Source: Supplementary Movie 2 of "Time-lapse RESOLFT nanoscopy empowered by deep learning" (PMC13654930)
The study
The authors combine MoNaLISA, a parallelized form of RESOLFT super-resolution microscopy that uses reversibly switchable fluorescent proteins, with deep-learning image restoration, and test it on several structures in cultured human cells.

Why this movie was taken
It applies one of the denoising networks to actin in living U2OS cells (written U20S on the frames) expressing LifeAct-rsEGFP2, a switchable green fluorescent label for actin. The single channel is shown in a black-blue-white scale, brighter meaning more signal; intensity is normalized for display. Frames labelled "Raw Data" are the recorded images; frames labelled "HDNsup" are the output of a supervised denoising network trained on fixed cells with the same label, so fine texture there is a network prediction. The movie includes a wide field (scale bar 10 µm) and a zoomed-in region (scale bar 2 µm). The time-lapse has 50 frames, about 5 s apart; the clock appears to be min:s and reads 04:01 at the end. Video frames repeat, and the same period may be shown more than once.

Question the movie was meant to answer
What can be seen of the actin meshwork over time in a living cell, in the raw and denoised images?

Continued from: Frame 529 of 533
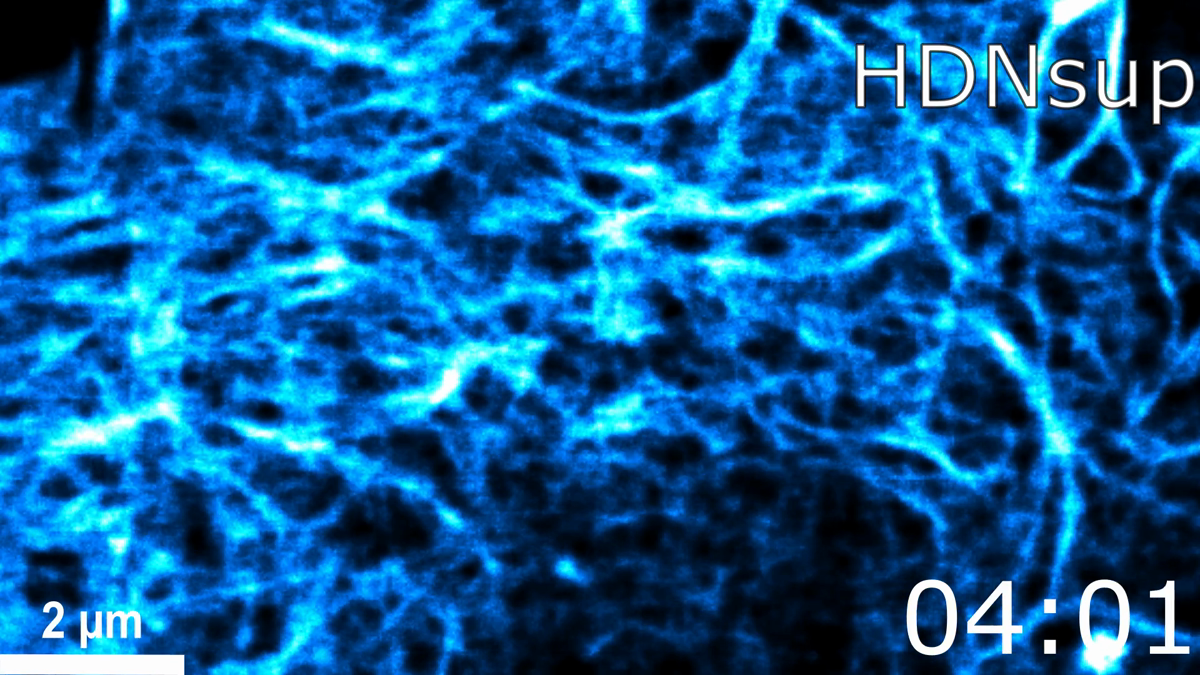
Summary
Neighbouring U2OS cells divide their actin between thick bundles, which probably carry tension, and a fine cortical mesh under the membrane. Until about 00:04 the movie magnifies a single moment; after that it follows the lower-left cell's cortex at about 5 s resolution. The first timed step is as large as about 30 s of later change, so the still was probably recorded earlier or at another focus. Thereafter the pace is steady. By 00:30 two deep patches disperse while hubs persist. From 00:53 to 01:16 strands beside the triangular hub merge into one curved bundle, and the straight bundle at the free edge is dismantled, later leaving a cleft. Dense cortex drifts away from the hub at roughly 0.1-0.2 µm/min, carrying the aster's centre, while the hub hardly moves. Between 02:04 and 02:29 a strand lengthens from about 0.6 to 2 µm. By 03:10 the central focus opens into a ring, which breaks by 03:34 and leaves a kinked bundle. At 04:01 the S-shaped bundle has largely dispersed, yet the border loop, the triangular hub's neighbourhood and the notched spot remain. Assembly, disassembly, crosslinking and myosin pulling could together produce this, but LifeAct alone cannot separate them.

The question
The movie answers this partly. It shows clearly that mesh strands are rearranged within tens of seconds while some hubs and border bundles outlast the four minutes (frames 315, 385, 455, 525 and 529). Raw images establish the thick bundles, aster centre, meandering bundle and bright spots (frame 1 and the fully raw view around frames 212-227; frame 245 is a mixture). Denoising makes the mesh look like continuous strands around small gaps (frames 129 and 167), but many of the smallest meshes sink into grain in the raw image. Every timed image is denoised, so brief, fine changes cannot be checked against raw data. Straight-sided patches follow a fixed scan pattern, so their outlines are not cell structure. The two scale bars disagree by nearly 30%; lengths and speeds in the zoomed time-lapse use the 2 µm bar and would be longer by the other. Subunit turnover, force and the wider cells' behaviour over time remain unmeasured.

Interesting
First, hubs outlive their strands but are not held alike. The triangular hub stays within about 0.3 µm while its neighbours merge and lose limbs (00:30-04:01); the aster's centre drifts about 0.7 µm by 03:30 with the cortex around it. One may be tied to an adhesion and the other embedded in a flowing cortex. I am fairly sure of the movement and unsure of the cause. In HeLa cells such asters depend mainly on Arp2/3 rather than myosin (PMC5316839), so imaging paxillin and myosin II, then inhibiting Arp2/3 and myosin separately, would test it.

Second, the central focus passes from ring to kinked bundle (03:10-03:57). This could be an actin coat leaving a vesicle, or an open mesh collapsing into a bundle. I have low confidence, because the hole is only about 0.3 µm wide; a membrane or clathrin marker and matched raw frames would help.

Third, deep actin patches have different lifetimes: some fade within 10-25 s, while another lasts minutes, re-compacts and fades by 03:57. They may be endocytic sites and longer-lived vesicle-associated actin. I have moderate confidence in the difference and low confidence in identity; endocytic markers, Arp2/3 inhibition and z-stacks to exclude focal drift would test this.

